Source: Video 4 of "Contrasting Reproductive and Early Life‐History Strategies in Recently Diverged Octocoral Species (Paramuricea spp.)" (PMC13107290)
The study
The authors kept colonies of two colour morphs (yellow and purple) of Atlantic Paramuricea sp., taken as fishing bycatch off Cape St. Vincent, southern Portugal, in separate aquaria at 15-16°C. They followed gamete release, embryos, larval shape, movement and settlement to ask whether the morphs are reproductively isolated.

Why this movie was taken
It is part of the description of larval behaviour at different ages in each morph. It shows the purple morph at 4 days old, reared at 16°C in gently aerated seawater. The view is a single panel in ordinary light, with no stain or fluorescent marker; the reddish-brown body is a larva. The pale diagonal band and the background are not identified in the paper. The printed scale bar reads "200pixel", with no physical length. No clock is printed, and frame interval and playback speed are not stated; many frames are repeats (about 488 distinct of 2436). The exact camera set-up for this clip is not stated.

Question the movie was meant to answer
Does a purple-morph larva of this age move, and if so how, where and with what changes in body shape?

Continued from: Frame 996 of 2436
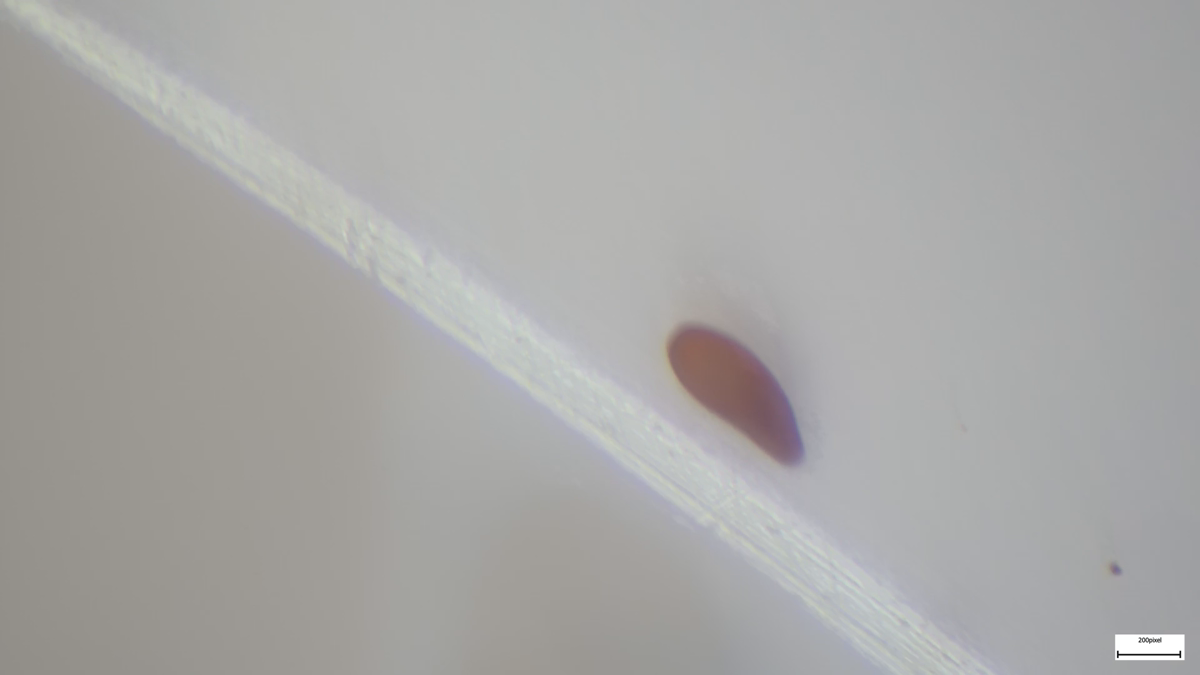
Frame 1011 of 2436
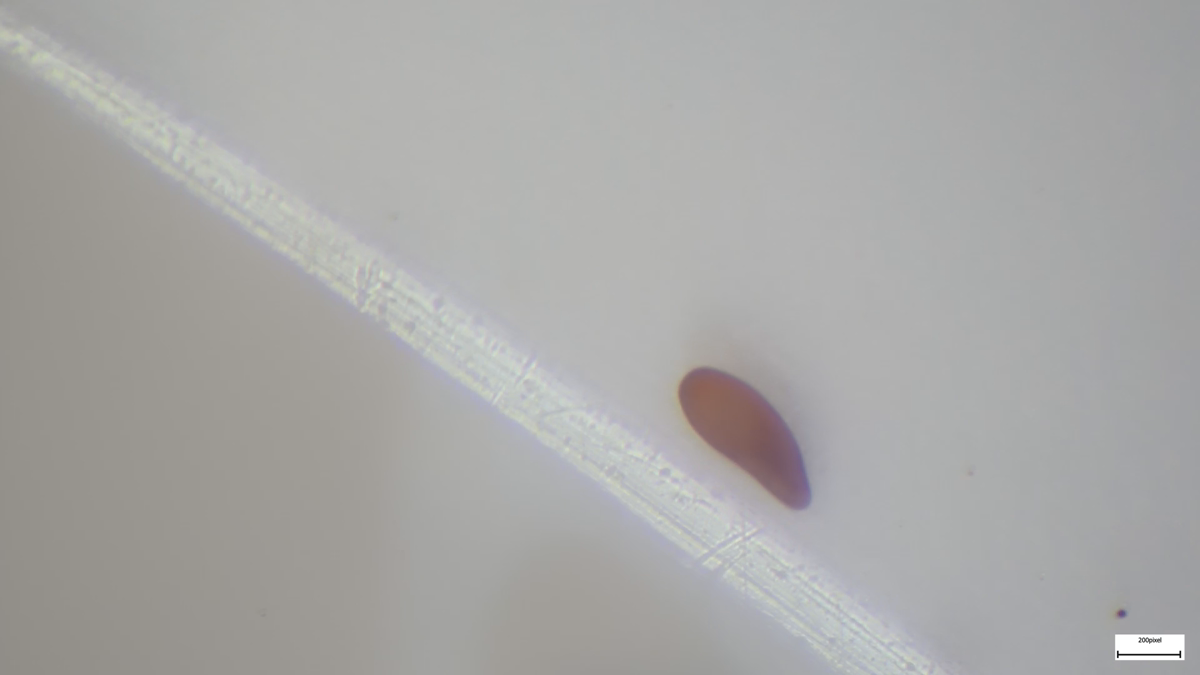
The larva keeps its posture, and any movement is again within what a slow glide would give, so these frames do not show that it has stopped. Its body moves by about a quarter of a length, but the specks and scratches move almost equally, so this is the view shifting. The remainder is only about 2% of a body length, partly forward and partly sideways, away from the band. The axis tips by about 1.5° away from the hollow flank, mainly because the broad end shifts, which is the opposite of what a bend acting as a rudder would do. It is close to the measurement limit, and moving water could also nudge the body if the dish was shifted.

Length holds, with no twitch or squeezing wave. The concave flank looks slightly more hollow near the narrow tip, which could be contractile cells on that side tightening the bend, though changing focus would look similar.

The band's scratches sharpen while the wisps by the broad end have almost vanished, so the wisps probably do not lie in the scratches' plane. That removes the last note's slight preference for surface marks over mucus.

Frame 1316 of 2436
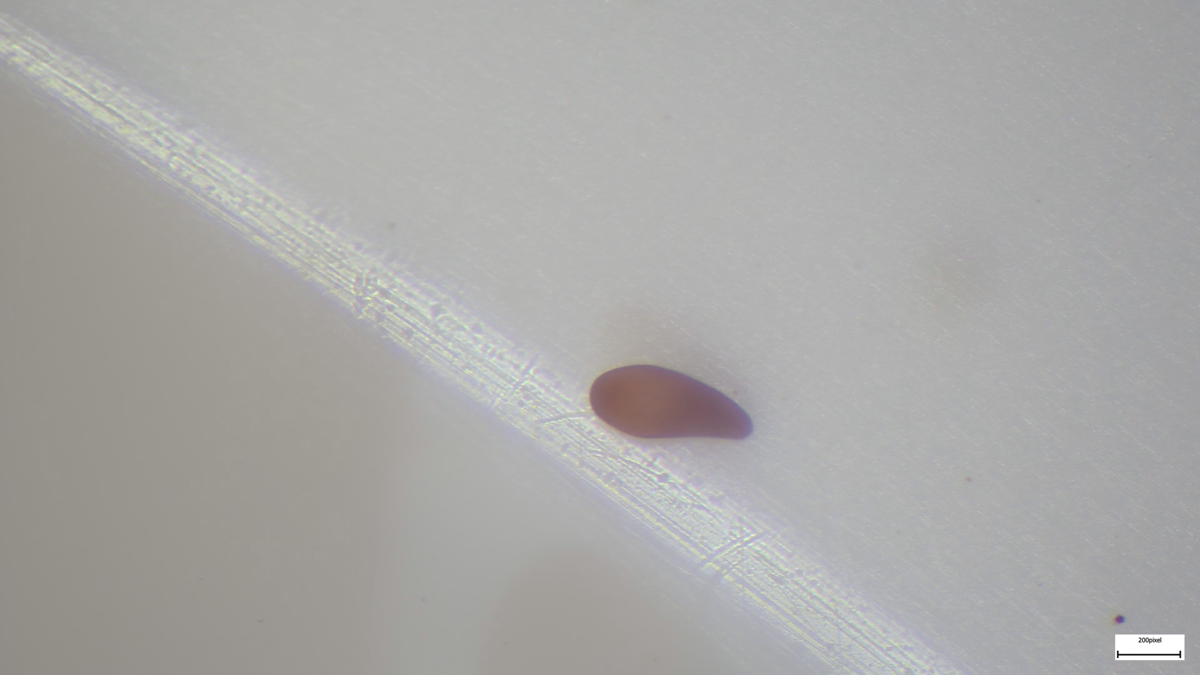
The larva keeps gliding broad end first and curves back toward the band. Its axis first drifts a further 2–3° away from the hollow flank, then turns about 35° toward it, so the bend and the turn part company briefly before they agree again. The glide does not stop during that time; it continues at its recent slow pace and then quickens, covering about half a body length relative to the scratches. Swinging past parallel until the broad end overlaps the band's margin argues against alignment with the band.

The bend, held by contractile cells or brought into profile by a slow roll, is followed by a turn to the same side, although uneven ciliary thrust could contribute. Apparent length falls by about 6–7% and the outline's area by about 9%, while width hardly changes. A contracting body should widen, so tilting out of the image plane is the more likely cause.

An out-of-focus smudge moves about two body lengths on a different course. If it is drifting debris, water at its depth moves differently from the larva, favouring active travel; it might instead be another swimmer. The haze keeps its offset as the body turns, favouring a shadow over mucus trailing from the broad end.

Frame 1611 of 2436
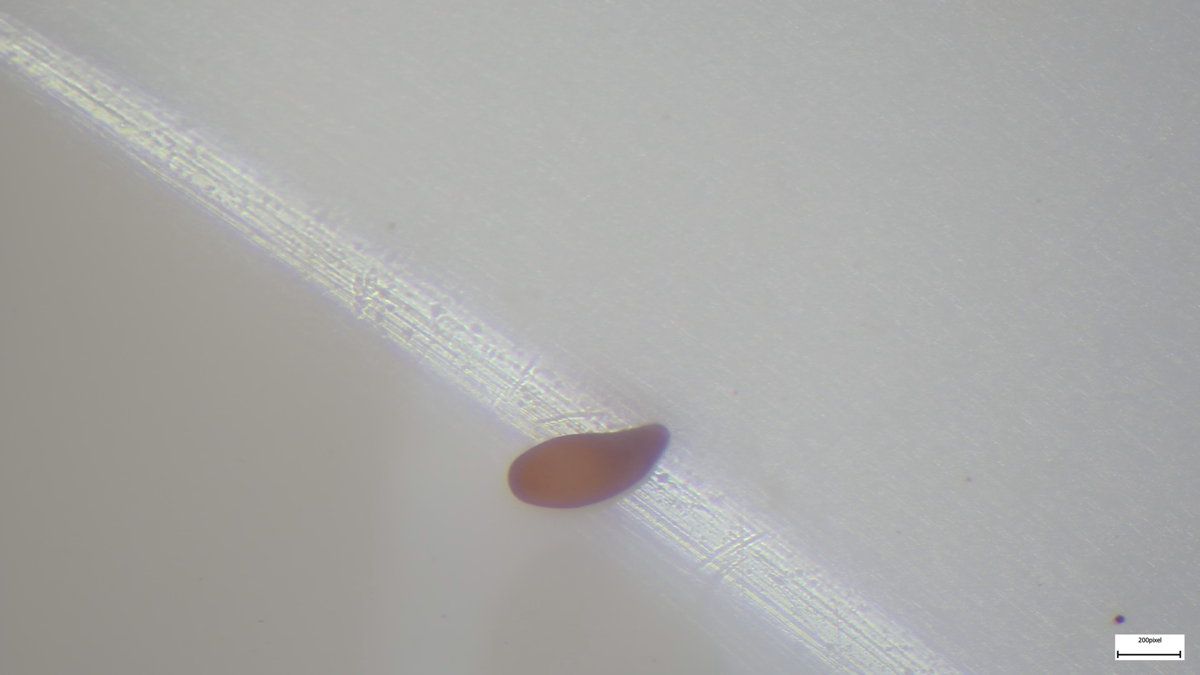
The larva crosses the band again, broad end first, while its curvature switches sides for a second time. The flank facing the band begins hollow, the body looks nearly straight early on, and then the opposite flank hollows near the narrow tip. Either contractile cells relaxed on one side and shortened on the other, or the larva rolled about its long axis and carried a fixed bend round. The same study's Video 6 describes purple larvae rotating about this axis, mostly while swimming upward but sometimes near the substrate.

The body also tilts. Its visible length falls a further 4–5%, to about 10% below its earlier maximum, and then recovers, while its width hardly changes. That is foreshortening more than contraction, so one end probably lifted and came down again.

The axis swings about 33° in the old direction, well after the curve reverses, and then 7° back at the end. A rudder should act at once in such slow, viscous flow, so uneven ciliary thrust or rolling probably contributes. The larva travels about 0.6 body length, slowing midway while foreshortened and then accelerating, with sideways slip. The distant smudge drifts steadily on a diverging course, strengthening the case for active propulsion.

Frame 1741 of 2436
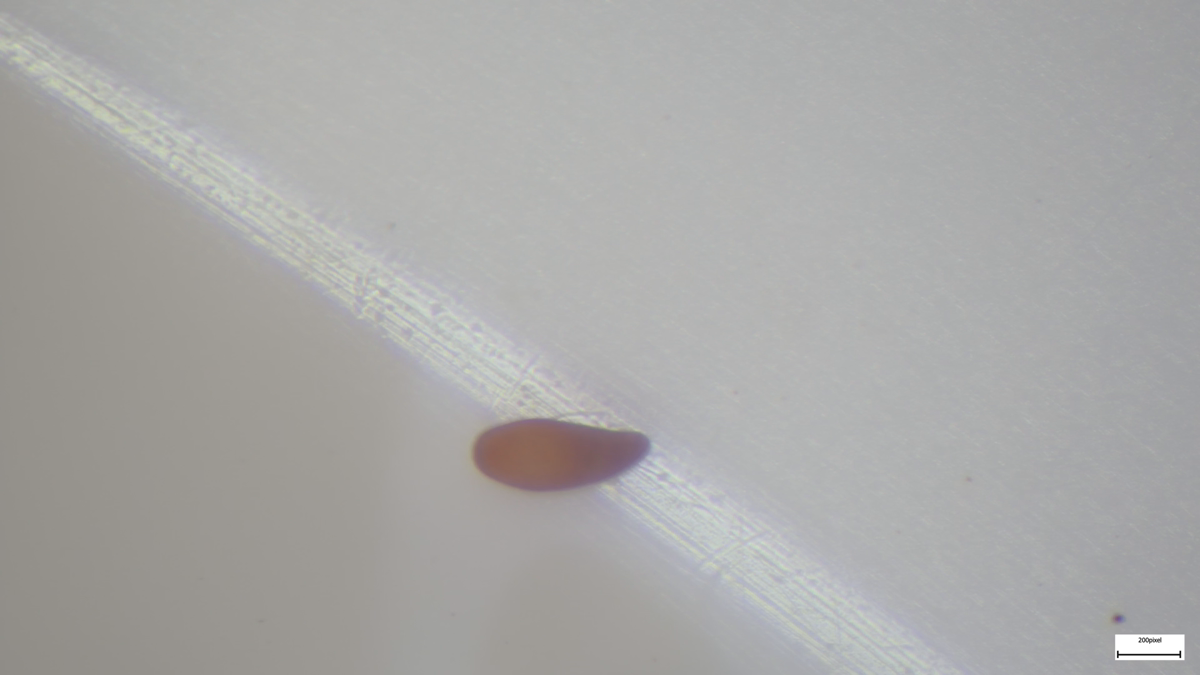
The larva is now turning the opposite way, so the slight swing back in the last note has become a sustained reversal, the second of the movie. Its axis swings about 14° toward the newly hollow flank. The broad end does most of the sideways moving and the tip shifts only slightly the other way, so the body pivots closer to its tip than to its middle. The turn now agrees with the reversed curve, but it strengthens while the curve eases, so turning seems to lag behind bending, whether contractile cells reversed the bend or a roll carried it round.

The larva advances under a fifth of a body length, broad end leading, slipping toward the hollow flank and gaining a little speed late. The tip comes more into line and the visible length rises gradually by about 5%, with little change in width. Levelling of the tilted body explains this well, although relaxing contractile cells could add to it. With no squeezing wave and the tip sliding across the band, cilia remain the likely engine, and attachment is not evident.

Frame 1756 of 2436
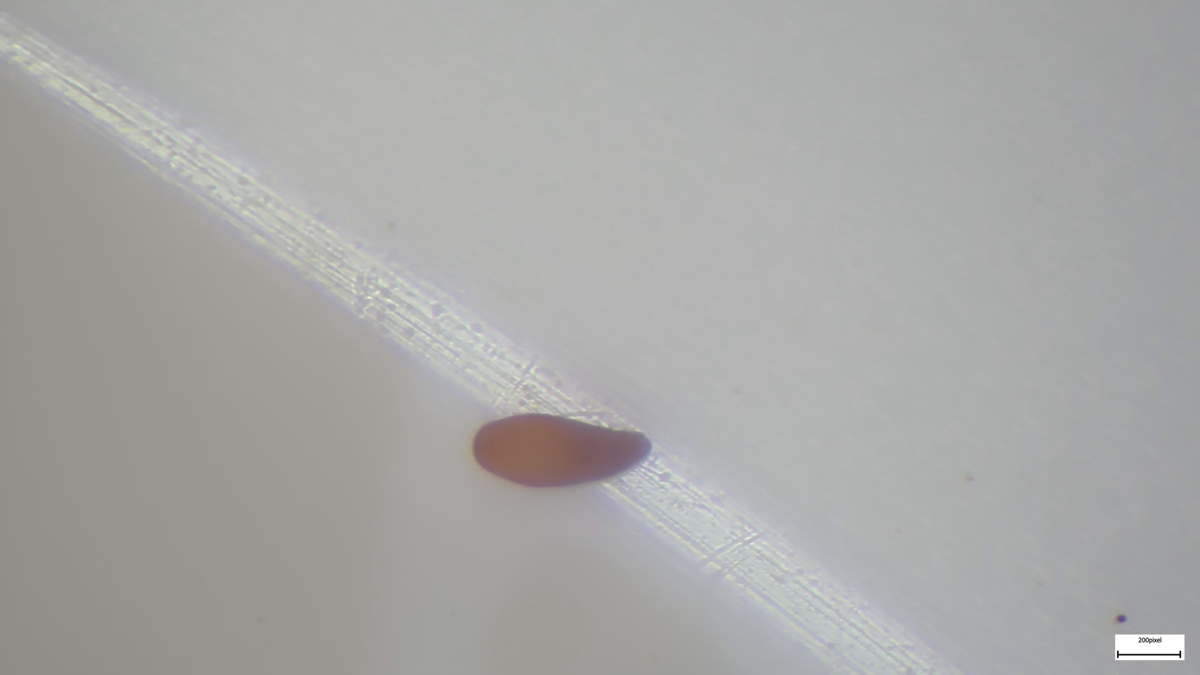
The larva keeps turning toward its hollow flank at about the same rate as before and shows no change of behaviour over this short interval. Measured against the scratches and specks, its axis swings about 2–3°. The broad end shifts sideways by about 4% of a body length and the narrow tip about 1% the other way, so the pivot still lies near the tip. The centre moves about 2% of a body length, which is what its slow glide would give in so few frames, though most of it is sideways toward the hollow flank.

The interval is therefore too brief to show a turn on the spot, and it does not separate a bend acting as a rudder from uneven ciliary thrust. The opposite motion of the two ends is hard to explain by the view shifting, although focus changes briefly here and limits the measurement. The hollow near the tip persists and length holds within about 1%. Contractile cells are probably just maintaining posture, and nothing shows attachment.

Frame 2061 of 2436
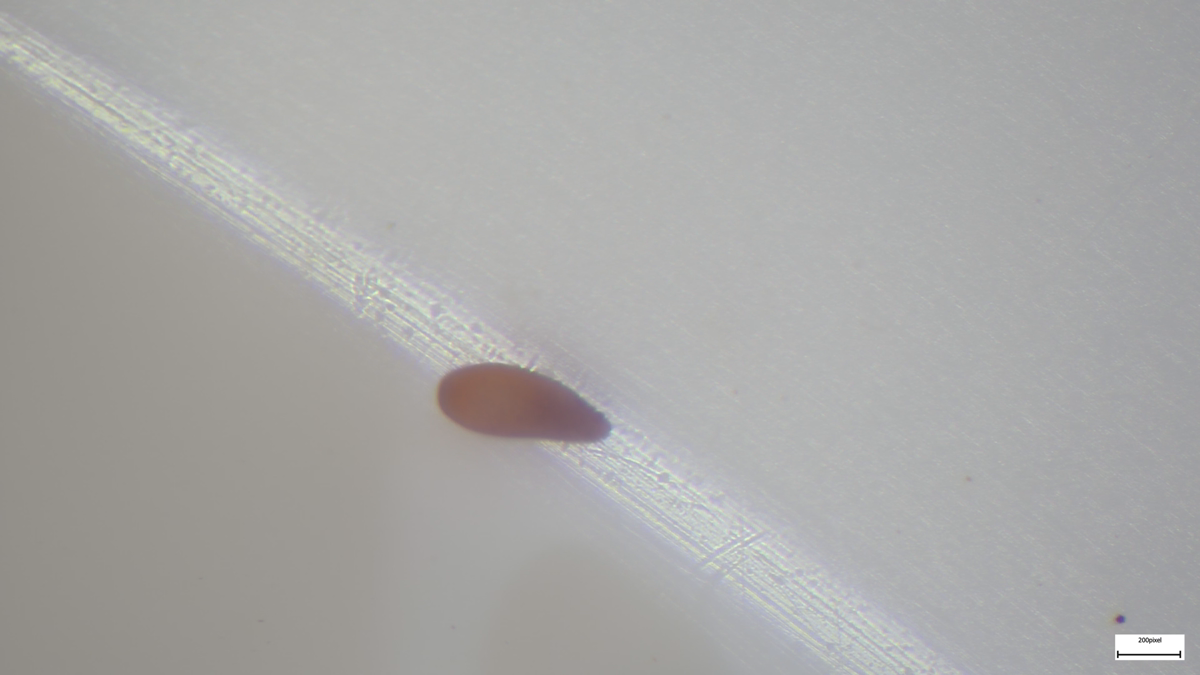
The larva glides on, slowing toward the end, and its curve switches sides for the third time. It moves about a third of a body length against the steady scratches, slipping mainly sideways toward the hollow flank at first, then more nearly along its axis with the broad end leading. The axis swings about 12° toward that flank, almost all in the first half. That flank then straightens and bulges, while the opposite flank hollows near the tip.

The turn fades as the curve eases, and once the curve reverses the axis turns back by 2–3°, which again links bend and steering. That turn-back is weak, so uneven ciliary thrust may matter too. The body stays near its greatest length as it straightens, unlike the foreshortened second switch. A repeated, gradual switch favours slow rolling that carries a fixed bend round, with the body tilting at only one phase of the roll, though alternating contraction of the two flanks remains possible. The strong slip could also include a weak current.

The tip slides along with the body, which argues against firm contact there.

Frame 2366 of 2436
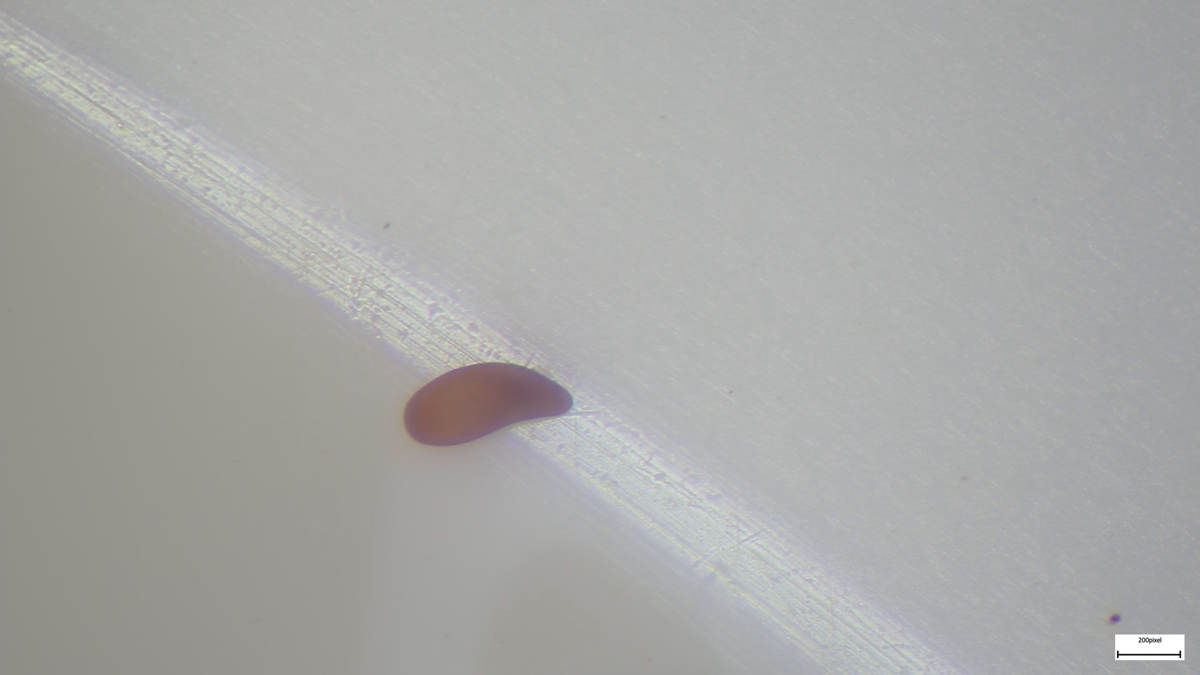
The larva is now turning back the other way more strongly, and the turn builds as its bend deepens. Its axis swings about 23° toward the flank that had only begun to hollow in the last interval, mostly in the second half, after that hollow becomes pronounced. The weak turn-back of the last note has thus grown into a full reversal, so the bend again looks linked to steering, with some delay.

The larva advances just under 0.2 of a body length, broad end leading and slowest in the first half, while its two ends swing in opposite directions around the middle. So much turning for so little travel suggests that uneven ciliary thrust adds to any rudder effect.

End-to-end length falls by about 3%, roughly half of which curving alone would give. The body widens by about 3% and the outline's area hardly changes, so tilting does not explain it. Contractile cells, perhaps mainly on the inner flank, may be shortening, even if slow rolling also brings a bend into profile. No squeezing wave appears, and the tip still slides across the band, so ciliary gliding without attachment remains the best reading.

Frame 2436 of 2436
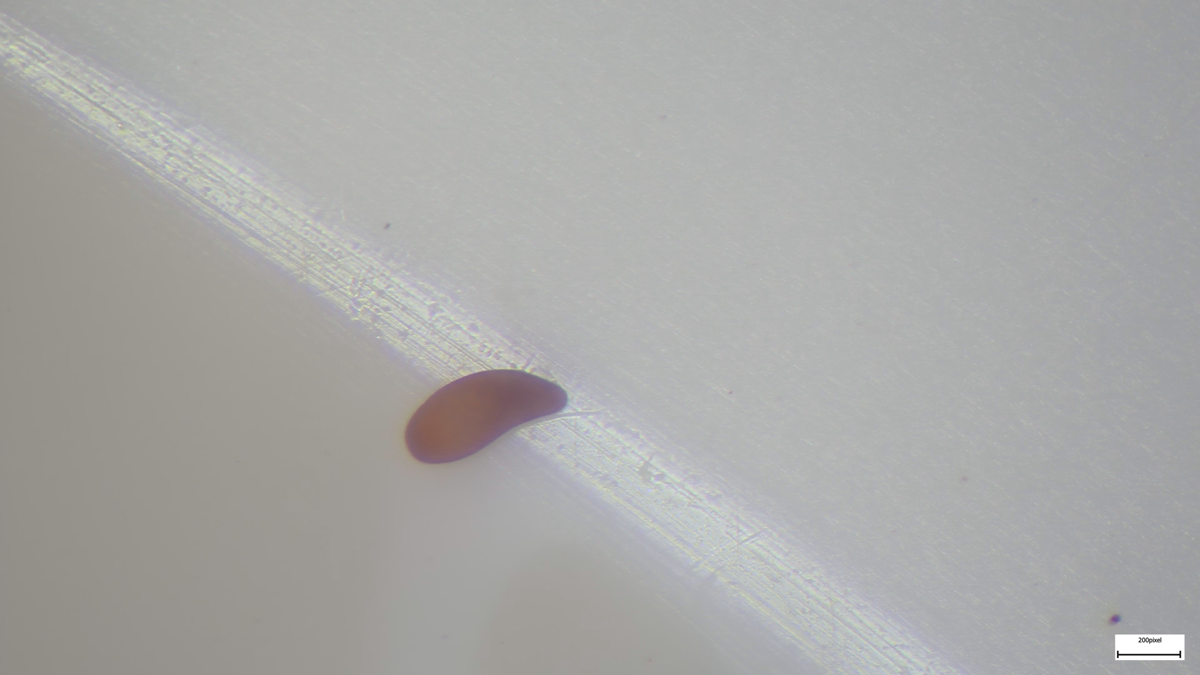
The larva ends the movie still turning, almost pivoting on the spot over the band. Its axis swings about another 10° toward the hollow flank at a fairly even pace, while its centre moves only about 6% of a body length against the still specks. The broad end sweeps toward that flank and the tip shifts less, the other way, which again fits uneven ciliary thrust with a held bend. The hollow deepens slightly at most and length falls by only about 1%, so contractile cells, or a slow roll, change the profile little.

Small particles pass over the band on courses different from the larva's. If they are at the same depth, a shared current cannot explain the larva's motion, though their depth is unknown and they may be swimmers themselves.

Overall, this purple-morph planula moves slowly but almost continuously, broad end first, in curved glides, with gradual bending, no crawling waves and no visible settlement. Its curve changes sides three times and its turn reverses after each change, which rules out a fixed one-way turning bias.

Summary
This planula is a non-feeding dispersal stage, probably powered by maternal yolk. Cilia, unresolved here, most likely provide thrust, while contractile cells or slow rolling set the visible bend. No clock is printed, so times are frame numbers. The larva first glided broad end first and swung about 48° (1–306), then crossed the scratched band (306–466) while its bend gradually eased. It ran nearly straight (581–811); there its curve changed sides (near 610) and its turn reversed (near 676). It turned the other way, pausing that turn but not its glide around 985–1065, and curved back over the band (to 1316). While recrossing, its curve switched again (near 1350), its body foreshortened by about 10% and recovered, and its turn reversed about 200 frames later. The curve switched a third time near 1890, and the larva slowed and finished strongly bent, turning tightly over the band (2366–2436). Measured against the fixed speck, it ended about 2.6 body lengths from its start, after a path of nearly four. No squeezing wave or attachment appeared. Turn followed bend, usually with a delay, so a simple rudder is not the whole story.

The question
The movie answers partly. Yes, this purple-morph larva moves, and nearly all the time: its pace was mostly 0.1–0.3 body length per 100 frames, fastest while crossing the band (386–466) and slowest, about half the lower figure, near 2061–2211. It travels broad end first in slow, curved glides, crossing the band without following it for long. Its outline stays a teardrop that straightens, changes its curved side three times and bends most strongly at the end. The largest change in visible length, about 10% (1011–1750), came with no widening, so it is probably tilt. Absolute speed, height above the surface and cilia cannot be determined, so swimming and surface gliding remain unseparated. The same study's Video 5 describes purple larvae from day 4 onward as mainly crawling slowly along the substrate, and its Video 2 describes 4-day yellow larvae as rapid zigzag swimmers that constantly change shape; this larva fits the first description better. In Mediterranean *P. clavata*, planulae were the only net sinkers among three gorgonians (PMC7581755), which also fits life near the bottom. One larva cannot represent the morph or establish a difference from yellow larvae.

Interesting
1. The curve switches sides three times and reaches similar depth on both sides, and the body tilts at only one of the three switches. A fixed bend carried round by slow rolling, roughly once per 1,300 frames, would explain this; alternating contraction of the flanks could too. I favour rolling, with low confidence, although slight shortening with widening at the end suggests that contraction also occurs. Tracking a spot of vital dye on one flank, or filming from two angles, would separate them.

2. Turning follows bending, best matched with a delay of about 150–200 frames. A passive rudder should act at once in slow, viscous flow, so perhaps stronger-beating cilia lie partly round the body from the bend, or are separately controlled. Confidence is moderate for the delay in this larva and low for the cause. High-speed imaging of cilia with tracer particles would test this, with particle-only controls for currents.

3. The narrow, trailing end transmits less long-wavelength and more short-wavelength light than the broad end throughout, so the two ends differ in tint more than in overall darkness. Pigment and yolk may be distributed differently along the axis. The pattern is clear, but its cause is a guess, since thickness and lighting could contribute. Sections with lipid staining, plus oral and aboral markers, would test this and confirm which pole leads.

